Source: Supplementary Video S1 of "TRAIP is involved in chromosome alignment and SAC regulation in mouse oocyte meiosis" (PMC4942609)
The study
The authors collect immature (germinal vesicle stage) oocytes from 6-8-week-old ICR mice, inject siRNA against TRAIP, an E3 ubiquitin ligase, or a negative control siRNA, hold them in milrinone for 24 h, then wash and culture them, and test what TRAIP does in meiosis.

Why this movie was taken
It is the control for a live-imaging comparison with TRAIP-depleted oocytes (Supplementary Video 2). The file caption gives only the video number; the text identifies Video 1 as the control, presumably injected with control siRNA. DNA is stained with Hoechst 33342 (blue), the only marker shown; spindle and cell membrane are not labelled. Single panel, spinning disk confocal, 20x objective. The methods state one image every 5 min for 10 h, but the file has 96 frames, so the exact span covered is unsure. No clock or scale bar is visible in the first and last frames.

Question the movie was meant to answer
How do the chromosomes of a control oocyte move and arrange themselves over time in culture?

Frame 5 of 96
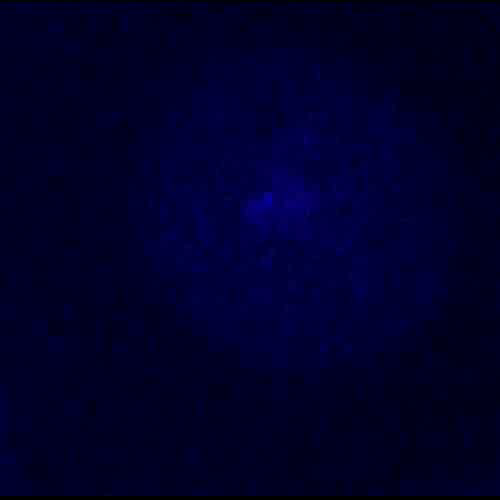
This is a single mouse oocyte, a cell known to be roughly 80 µm across, that has been arrested in prophase of meiosis I with its paired homologues held as 20 bivalents by crossovers and cohesin. In the ovary, high cAMP keeps CDK1 inactive. Milrinone does the same in the dish by blocking the phosphodiesterase PDE3A, buying time for siRNA to act. After washout, cAMP falls, CDK1–cyclin B switches on, the nuclear envelope breaks down and the chromosomes condense. A spindle built without centrioles then has to gather and align the bivalents before the anaphase-promoting complex lets homologues separate, and actin carries the spindle to the cortex so that only a small polar body is lost. This control sets the normal course against which TRAIP loss will be judged.

At present the DNA is still one loose group near the cell centre: Hoechst marks a compact bright patch beside a fainter, broader cloud, with no plate and no second DNA mass. The oocyte is therefore early, before alignment and well before anaphase. The patch could be chromatin inside the germinal vesicle or bivalents gathering just after envelope breakdown; the weak signal, with no envelope marker, cannot separate these. The dim haze that outlines the cell is probably cytoplasmic background, perhaps including mitochondrial DNA.

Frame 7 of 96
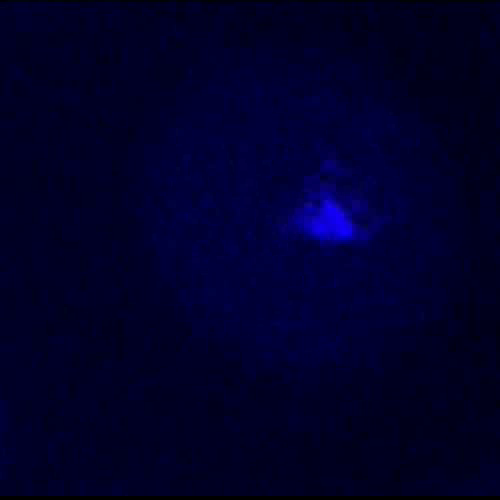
The chromosomes now form one dense, roughly wedge-shaped cluster still well inside the oocyte, with fainter Hoechst-stained DNA around its edges and a wisp extending from its tip. This fits bivalents gathered soon after envelope breakdown, when microtubules and motors in other mouse oocytes collect them around a forming spindle. Chromatin packed against the nucleolus in an intact germinal vesicle could look similar. The cluster has neither the flat band of an aligned plate nor a partner mass, so homologues have not visibly separated.

The DNA stayed dim and spread through the preceding frame. Within a single interval, nominally 5 minutes, its signal roughly doubled and its visible centre lay about 11 µm further toward one side, while the oocyte's outline stayed in place. The oocyte's DNA content does not rise in meiosis, and condensation is usually more gradual, so most of the brightening probably reflects chromatin entering the focal plane. The oocyte as a whole did not drift in this view; its nucleus or chromatin may have moved, the cell may have turned about its own centre, or a different part of the DNA may simply have come into focus. My earlier "loose group" was therefore probably partly out-of-focus DNA, and rapid compaction is not established.

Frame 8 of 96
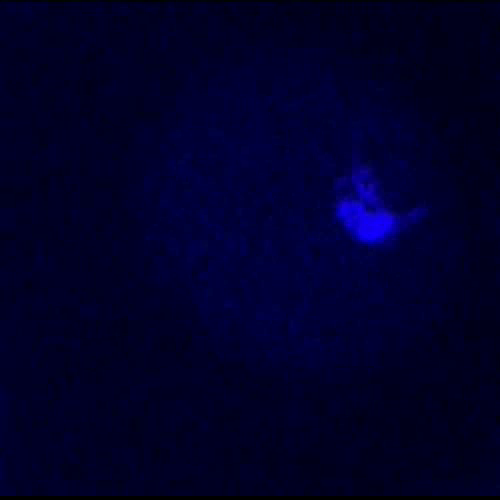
The chromatin is still one connected group, but it now curves around a darker hollow: a dense crescent, with one strand rising from its concave side and a thin wisp reaching toward the nearer cortex. DNA bordering a DNA-poor space fits condensing chromatin around the nucleolus or inside the germinal vesicle. It also fits bivalents which, in other mouse oocytes, spread over an early microtubule ball just after envelope breakdown. The first reading now deserves as much weight as the gathering I favoured in the last note.

The whole group also lies nearer one side of the oocyte, about 19 µm from the cell centre instead of 9 µm, while the cell's faint outline stays in place to within about 1 µm. Taking the cell as about 80 µm wide, that is roughly 10 µm in one nominal 5-minute interval, much faster than actin-driven spindle migration, which usually takes hours. The oocyte therefore did not drift. A turn of the oocyte about its own centre, or a turn or shift of the nucleus within the cytoplasm, is more likely, and would also bring different DNA into focus. There is still no plate or separated second mass, so neither alignment nor anaphase is visible.

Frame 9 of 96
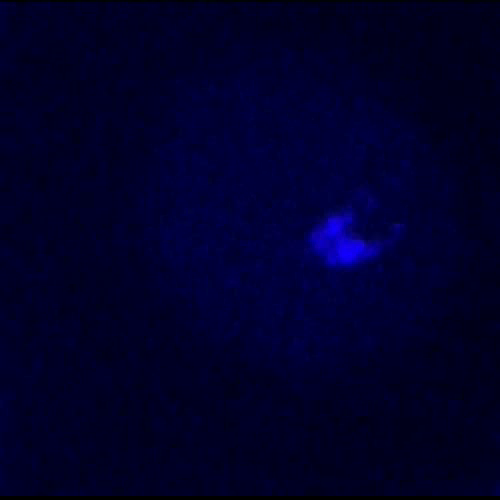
The chromatin is moving as one connected unit, and it keeps its curved form as it goes. The dense crescent, the dark hollow and the thin wisp all persist while the group shifts by about 10 µm, taking the oocyte as about 80 µm wide. Much of this shift runs sideways around the cell, so the group ends only about 5 µm closer to the cell centre. A hollow that travels with the DNA is probably a real structure rather than a chance gap. At roughly 10 µm across, it could be the nucleolus bordered by condensing chromatin, or an early microtubule ball with bivalents around it.

This move undoes about half of the previous outward one, which argues against steady spindle migration to the cortex. The oocyte's outline again stayed in place, so the nucleus or the whole cell probably turned, or the nucleus moved within the cytoplasm.

The dense arc now shows at least two lumps, which may be bivalents condensing or grouping. The strand beside the hollow has faded, probably by leaving focus. No plate or separated DNA mass is visible.

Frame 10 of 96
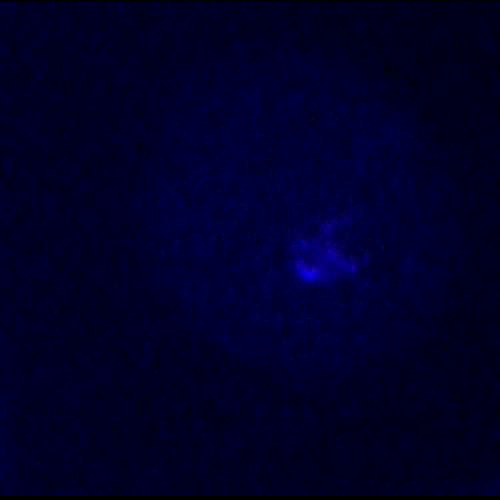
The chromatin is still one connected group, but it now looks like an open network: one bright lump at its edge, joined by fainter strands to an arm on each side of the DNA-poor hollow, which stays open on the same side. A second, smaller gap, perhaps 4–5 µm across, shows beside the lump. The oocyte cannot lose DNA or decondense this far in a nominal 5 minutes, so most of the dimming probably reflects a different slice through the same chromatin as the group tilted or moved in depth.

That makes the solid arc of the last frame partly a matter of focus, and its lumps weaker evidence for condensing bivalents. A second gap fits strands or bivalents spread through a volume slightly better than a simple rim around one nucleolus, though neither is excluded.

The group also shifted about 7 µm, again too fast for usual spindle migration and more sideways than inward. Neither a plate nor homologue separation is visible.

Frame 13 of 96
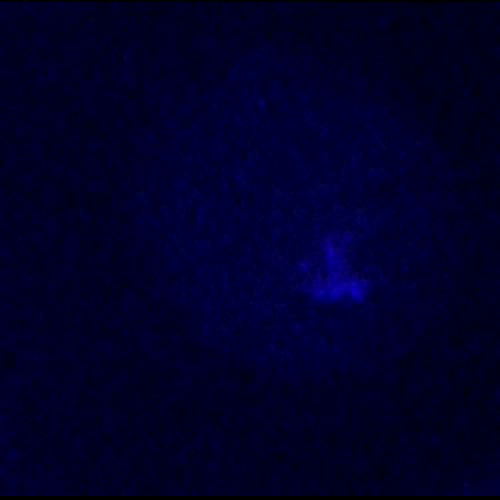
The chromatin is probably still being gathered rather than aligned. Most of it now forms a lumpy band roughly 15 µm long, with a strand rising from its middle almost at right angles. A metaphase plate would have drawn that strand in. The strand and one end of the band probably continue the two arms seen before, with the DNA-poor gap still between them.

The group dimmed and blurred first, then sharpened into this form, which it has kept over the last interval. That fits a turn or depth change bringing another side into focus, with some real rearrangement possible. It also moved about 6 µm over a nominal 15 minutes, almost directly away from the cell centre and mostly in one step, to lie about 19 µm off-centre. The oocyte's outline did not follow, so the chromatin or its nucleus moved within the cell or the cell turned. The step sizes have eased, and an outward move this early, before any alignment, is not evidence of spindle migration.

A small spot now lies apart from the band, where fainter chromatin lay earlier. It could be a bivalent not yet gathered, which would favour envelope breakdown having occurred, or DNA whose link is out of focus. No homologue separation is visible.

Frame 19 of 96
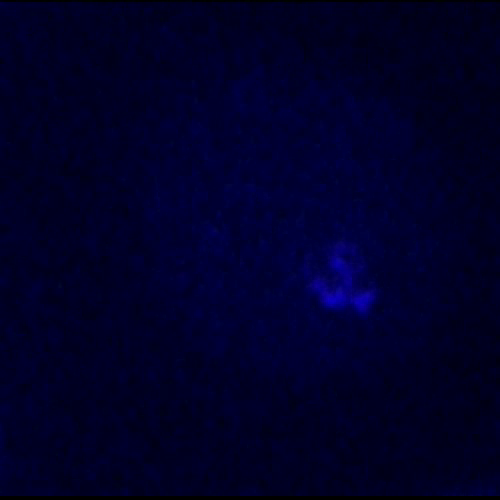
The chromatin is settling into distinct clumps without yet lining up. A narrow cleft has split the lumpy band into a large clump and a smaller one, while the strand now curls over a small gap at its far end. The cleft appeared within about two intervals and persisted while the group stayed almost in place, so it is probably real structure, made by condensation or local rearrangement. The clumps, roughly 5–8 µm across, probably each hold several bivalents.

The cleft is not anaphase: its sides are unequal, remain neighbours and do not move apart. The whole group still spans about 20 µm, with no plate. That would fit bivalents around an early spindle, but also condensing chromatin inside a germinal vesicle. No dye-poor zone surrounds the chromatin, whereas the oocyte in the companion TRAIP-depletion movie begins with one around a ring of DNA, probably its germinal vesicle. This leans weakly toward an envelope already broken down here, although the fainter haze in this oocyte could hide a nucleus.

The group made a net shift of only 2–3 µm in a nominal 30 minutes and lies about 21 µm off-centre. The isolated spot did not persist as a separate body, so it is weak evidence for an ungathered bivalent.

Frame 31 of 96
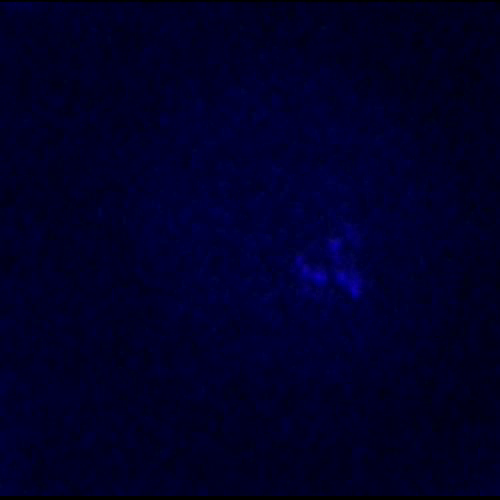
The chromosomes keep rearranging within a space of nearly constant size, without yet lining up. In the first few intervals, faint arcs of chromatin joined the band to the strand as an almost closed ring, roughly 12–15 µm across, with a bright clump at its upper rim. The arcs then faded, and over the nominal hour the strand lost its visible link to the band, leaving the compact clump beside a wider DNA-poor gap. The band then resolved into lumps about 3–5 µm across. By now the chromatin forms three unequal clusters around that gap, spanning about 20 µm. Smaller, separate lumps are what condensed bivalents should give, so prometaphase after envelope breakdown is now somewhat likelier. In other mouse oocytes, bivalents move over the early spindle's surface to a prometaphase belt (PMC12457643). The ring could be such a belt or a slice through one, but chromatin around a nucleolus is not excluded.

The cleft I called probably real structure closed partway through, and another gap opened nearer the band's middle. Such breaks are therefore temporary, through local movement or focus, and not homologue separation.

The group moved about 5 µm toward the cell centre, so there is no sign of spindle migration to the cortex.

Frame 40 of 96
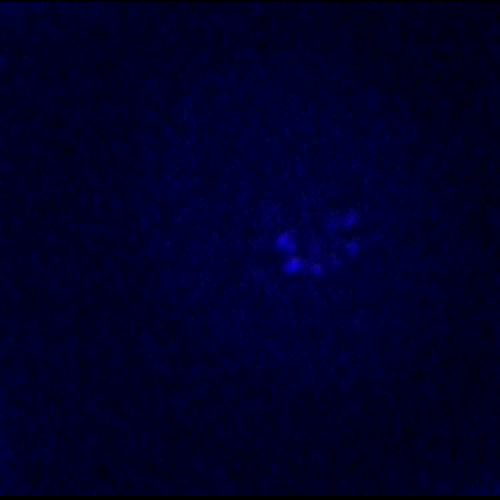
The chromosomes have become more individual and still lie around a DNA-poor centre. Over a nominal 45 minutes, the three clusters resolved into roughly six or seven lumps, mostly 3–5 µm across, in an open ring with one faint lump inside. Most of this happened midway, and the pattern then held for about three intervals, so it is probably real. There are too few lumps for 20 bivalents, so some probably hold several, or others are out of focus.

This strengthens the case for condensed bivalents in prometaphase. In other mouse oocytes, bivalents move outward to a belt around the early spindle before aligning. The slight widening, to about 24 µm, fits that but could be a tilt, as the brightest DNA also switched sides. Bivalents under an intact germinal vesicle envelope remain possible.

The group also moved about 9 µm inward, from roughly 16 to 7 µm off-centre, while the oocyte's outline stayed still. Part of this comes from lumps appearing on the side facing the cell centre. The rest may be centring, since an actin-based centring force persists in meiosis I in other mouse oocytes (PMC7054987), or a turn of the cell. It is the opposite of cortical migration, and there is no plate or homologue separation.

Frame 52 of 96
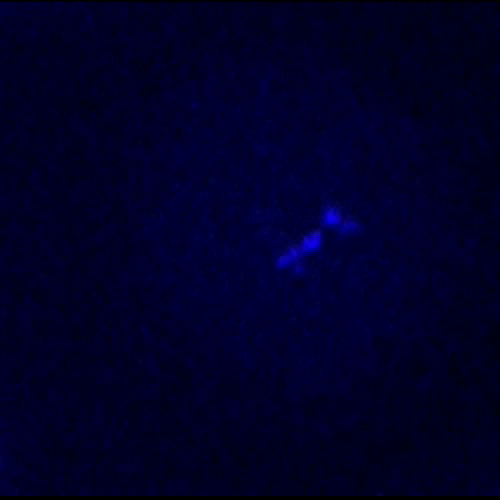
The bivalents are now lining up. Over a nominal hour the open ring first widened slightly to about 26 µm, with faint lumps showing along its open side, then closed into a narrow bar about 16 µm long and 4 µm thick, with a bright lump beyond one end, nearly in line. Two fainter lumps still lie off the line, so alignment is incomplete. The lumps on one side merged first, and that cluster then stretched into the bar, mostly in the last few intervals, while the DNA-poor centre disappeared.

Such a line suggests a bipolar spindle, probably lying across the bar, with motors and kinetochore microtubules drawing bivalents to its equator. An intact germinal vesicle, which I kept open until now, is therefore unlikely.

Some of the change could be a belt of bivalents turning edge-on, since the overall length returned to 23–24 µm and the chromosomes' total signal rose modestly, as if more of them had come into focus. The merging of neighbouring lumps still suggests real congression.

The group shifted about 4 µm without moving outward, so cortical migration is not visible, and no homologues have separated.

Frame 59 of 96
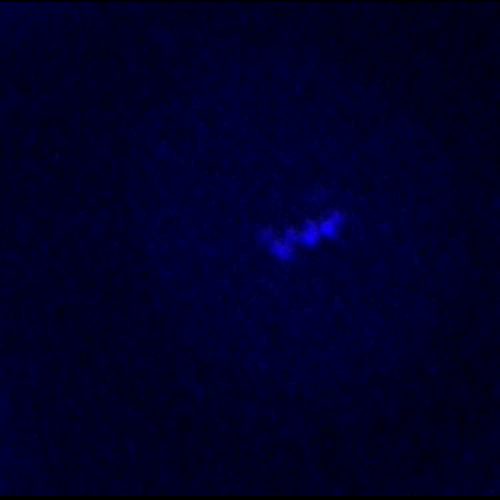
The bivalents are joining into a more continuous line, but the plate is still unstable. The gap that set one lump apart from the bar persisted for about three intervals and then closed, leaving a nearly unbroken row about 22 µm long. Motors and kinetochore microtubules probably drew these bivalents toward the spindle equator. The row also turned by nearly 20°, so the spindle or the whole oocyte may have rotated slightly, bringing the pieces into line in this view.

The row has since become lumpier and bent. A faint lump lies beside one end, and weaker DNA sits about 8 µm off the line on the same side. These may be bivalents not yet at the equator, or the out-of-focus far side of a tilted belt. In other mouse oocytes, incorrect kinetochore attachments are common in meiosis I, and most are corrected before homologues separate (PMC7363986), so imperfect alignment now is not surprising.

The group shifted only about 3 µm, and no second DNA mass is moving apart, so neither cortical migration nor homologue separation is visible.

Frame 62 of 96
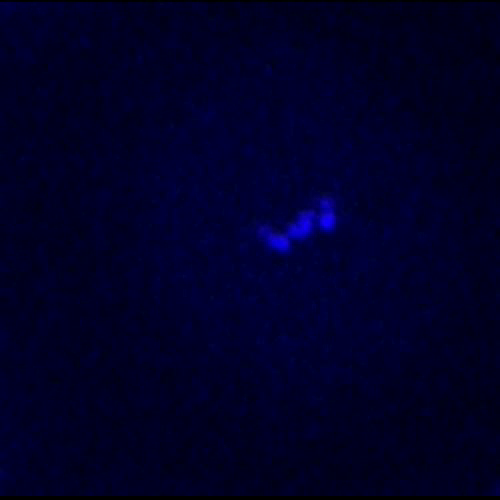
The bivalents are still shifting within the forming plate, so alignment has loosened locally rather than tightened. Over a nominal 15 minutes the row broke into three short clumps. The clump at one end first steepened and lengthened, then resolved into two lumps about 4 µm apart, set across the row more than along it, as a gap opened between it and the middle clump. At the opposite end, the faint side lump drew against its neighbour early and stayed there.

Probably, kinetochore microtubules and chromosome-arm motors are nudging bivalents back and forth along the spindle axis while attachments are corrected. The crosswise pair could be two bivalents at different positions, or one being stretched toward both poles; tilt may contribute.

This is not anaphase, because only one end changed and no two matching masses are moving apart. The weaker off-line DNA faded, so it either joined the row or left focus. The group moved only about 2–3 µm, so cortical migration is still not evident.

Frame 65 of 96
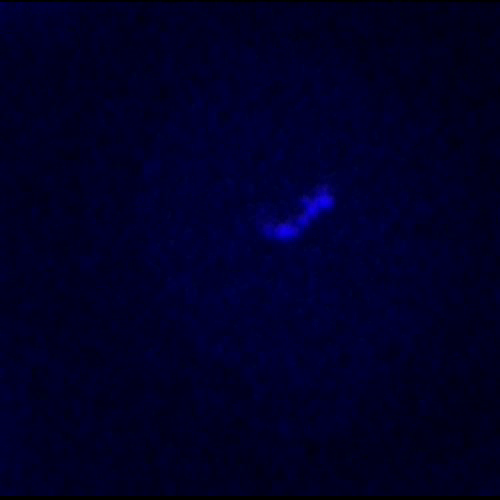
The bivalents have drawn back together, so the loosening of the plate was temporary. The three clumps are again one continuous row, roughly 22 µm from end to end. The gap beside the crosswise pair was still open after the first interval, then closed within the next, nominally 5 minutes, as the two lumps merged into one dense end mass with a small projection. Kinetochore microtubules and motors probably returned these bivalents to the equator, although a slight tilt could also hide the gap. Rejoining supports back-and-forth movement during attachment correction, and further argues against the start of anaphase.

The row is not yet a straight metaphase plate. It has become more bent, with one arm now rising at about 45° from the other, and faint DNA remains on its concave side. This may be bivalents at unequal positions along the spindle, or a tilted belt. The group shifted only about 3–4 µm, with no directed cortical migration established and no separating homologues.

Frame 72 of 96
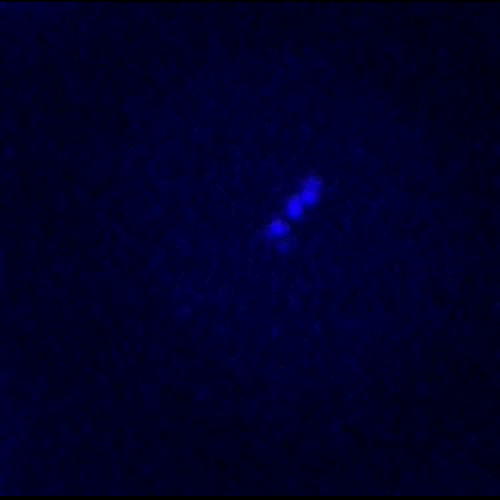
The bivalents are lining up more straightly, although the plate is still incomplete. Over a nominal 35 minutes the bent row became a nearly straight line about 20 µm long, turned roughly 12–15° toward its steeper arm. A dim lump about 7 µm off the line first stood apart on the former concave side, then drew nearer and was lost beside the end clump, while dim DNA at the opposite end came into line. Kinetochore microtubules and motors probably drew in these late bivalents, though leaving focus could explain the first.

The unbroken row I described last time was brief: a gap reopened within one interval, leaving one end clump persistently separate. A different faint lump now lies about 5 µm from that clump, so at least one bivalent may remain off the equator. Part of the straightening may come from the spindle or oocyte turning. No matching masses are moving apart, so anaphase has not begun, and the group has shifted only about 3 µm, so cortical migration is still not visible.

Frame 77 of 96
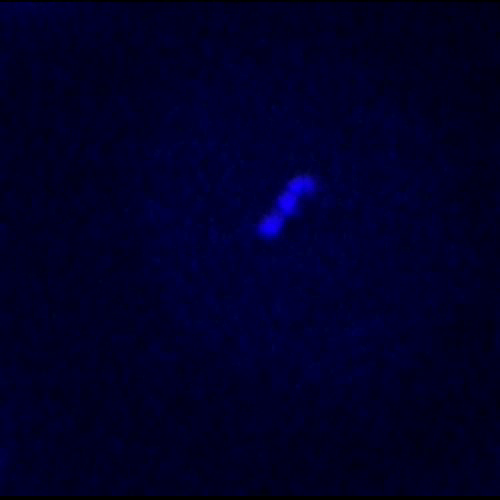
The bivalents now form their most complete plate so far, because the last visible straggler has joined the row. Over a nominal 25 minutes, the faint lump about 5 µm from the separate end clump moved up against it within one or two intervals, came into line as a tail, and is now part of a dense end mass. That clump also closed most of its gap with the middle of the row, leaving only a shallow notch. Kinetochore microtubules and motors probably pulled this late bivalent to the spindle equator. The row also steepened and then swung back, so slight turning of the spindle or oocyte may have helped bring it into line.

The plate is still not flat. The opposite end has curled into a small hook, perhaps one or two bivalents shifting toward a pole, or tilt. The row remains single and about 21 µm long, so homologues have not separated. It shifted only about 2 µm, so cortical migration is still not evident.

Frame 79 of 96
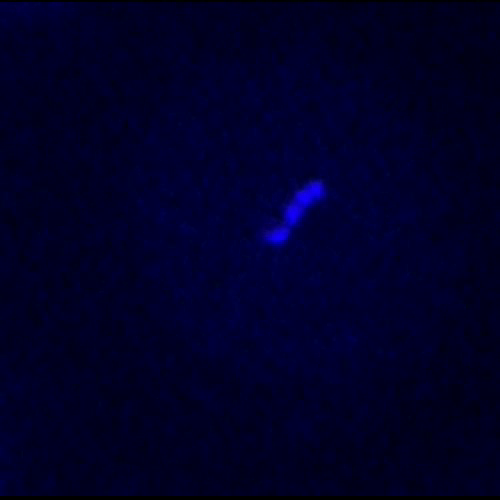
The bivalents are still shifting at the ends of the plate, which is not yet flat. Almost nothing moved in the first interval, when the small hook persisted. Then, within a nominal 5 minutes, the hooked arm straightened into a smooth row with its neighbours, while the dense clump at the other end flattened and swung out of line. That clump now trails a dim tip and joins the row only by a thin neck.

Probably, kinetochore microtubules and motors drew the hooked bivalents back to the equator as one or two at the far end slipped toward a pole, continuing attachment correction. However, the whole row also moved about 3 µm in that same step, so a slight turn of the spindle or oocyte could explain both changes.

The dim tip may be the straggler I described as incorporated, so its joining was perhaps less secure than I implied. The row remains single and roughly 21–23 µm long, with no sign of homologue separation.

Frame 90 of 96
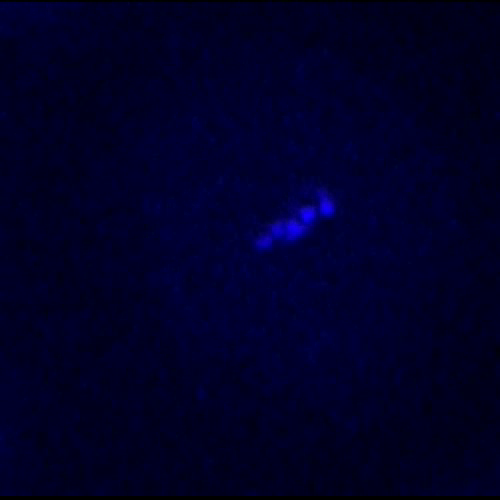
The bivalents remain in one row, but the row is turning and has opened into separate lumps instead of tightening into a metaphase plate. Over a nominal 55 minutes, the trailing end clump first swung back into line, and the row became straight and narrow while steepening by nearly 20°. It then turned the other way by almost 40°, in steps. Because most of the row turned together, the spindle or oocyte probably rotated, so part of the end swinging I attributed to attachment correction was probably rotation too.

After the reversal, the row resolved into about five lumps, mostly 4–5 µm wide. A gap isolates one end clump, whose faint tail now points across the row. This may be a bivalent slipping or being stretched along the spindle axis, or the rim of a tilted plate. Dim lumps at the other end briefly lay side by side, then lined up again.

No matching masses are moving apart, so homologues remain together, and the group's net shift is only about 3 µm.

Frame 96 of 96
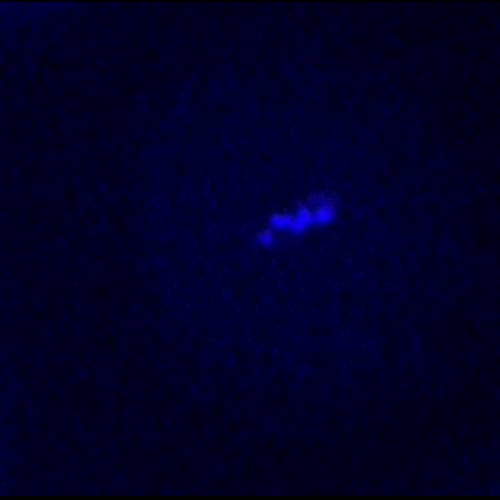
The bivalents end the movie still jostling within one row, in late prometaphase or an unsteady metaphase I. Over a nominal 30 minutes, the middle clumps merged and steepened by about 15° within two intervals, leaving a gap at each end, then swung back by more than 30°. One gap closed as the isolated end clump rejoined its neighbours, while a small lump at the other end stayed apart. The end clumps turned much less than the middle, so rigid rotation, which I favoured last time, cannot explain everything. Groups of bivalents probably also slid along the spindle axis during attachment correction, although a tilted, slowly turning plate could contribute.

The row remains about 22 µm long and lies within about 3 µm of the cell centre, without separating masses, polar-body DNA or cortical migration in this view. In other mouse oocytes the spindle migrates 4–7 hours after envelope breakdown, with anaphase and polar body extrusion at 7–9 hours (PMC6168559). The visible images nominally span 7.6 hours and breakdown was not timed, so the recording may simply stop too early, but the central row suggests the oocyte is also late. Hoechst illumination may slow progress. This control therefore shows gathering and incomplete alignment, not homologue separation.

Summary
A fully grown mouse oocyte leaves prophase arrest when cAMP falls and CDK1 switches on. A spindle without centrioles must then align 20 bivalents before homologues can separate. The first four frames are blank, so times here count 5-minute intervals from the first visible image (frame 5); sizes assume the faint disc is an 80 µm cell, and would be about a quarter larger if it includes the zona. In the first 40 min (frames 5–13), Hoechst-stained chromatin was a single irregular group around a DNA-poor hollow. It jumped by up to 11 µm per interval while the cell outline stayed still, so the nucleus or cell probably turned, the chromatin shifted inside it, or focus changed. Envelope breakdown could not be timed. From about 21 µm off-centre (frame 19), the group moved inward to about 7 µm by 2.9 h (frame 40), as it resolved into six or seven lumps in an open ring, probably condensed bivalents. By about 3.9 h (frame 52), the ring had become a bar, suggesting a bipolar spindle with microtubules and motors congressing bivalents. Gaps then opened and closed, stragglers approached the row, and it was most complete near 6.0 h (frame 77). It loosened and swung again, ending at about 7.6 h as one uneven row near the cell centre with a small separate end lump. Anaphase, a polar body and cortical migration were not seen.

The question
The movie answers it partly. This control oocyte's chromosomes went from an irregular group (frames 5–13) to a ring of lumps (frame 40), then to a row from frame 52, while moving toward the cell centre. Congression was stepwise and reversible: the row broke at frame 62, rejoined by 65, took in a visible straggler between 72 and 77, then reopened by 90. Frame 96 still shows an uneven row, so a stable, flat metaphase plate was not clearly reached, and homologue separation was not shown. With DNA as the only marker and apparently one optical view, tilt and focus cannot be separated from true movement. The companion TRAIP-depleted oocyte starts as a ring of DNA in a dye-poor space, probably a germinal vesicle, and later shows thick, separated clumps rather than a narrow row, also without clear anaphase in the frames viewed. The two may not start at the same stage. One oocyte of each kind cannot define normal timing or a TRAIP effect.

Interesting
First, bivalents may form a belt before the plate, as known in other mouse oocytes (PMC12457643). The nearly closed ring at frames 20–24, the ring at frame 40 and the bar at 52 fit this, but a tilting belt could mimic congression. Confidence is moderate. Three-dimensional imaging with labelled microtubules and kinetochores would test it.

Second, end clumps repeatedly left and rejoined the row (frames 59–96). This could reflect correction of kinetochore attachments, perhaps Aurora kinase-dependent, prolonging checkpoint signalling. Confidence is low to moderate, since rotation contributes. Tracking kinetochores with a MAD2 reporter, and mildly inhibiting Aurora B/C, would help.

Third, the chromosomes moved from about 21 µm off-centre to within about 3 µm of the centre, and the row later swung by about 35° without going to the cortex. An actin-based centring force that persists in meiosis I (PMC7054987) could explain the inward move, although the cell could also have turned. In other mouse oocytes the spindle migrates 4–7 h after envelope breakdown (PMC6168559), so this oocyte may be late, slowed by light, or migrating along the viewing axis. Confidence is low. Actin, spindle and membrane markers, longer recording at lower light, and unilluminated controls scored for polar bodies would distinguish these.

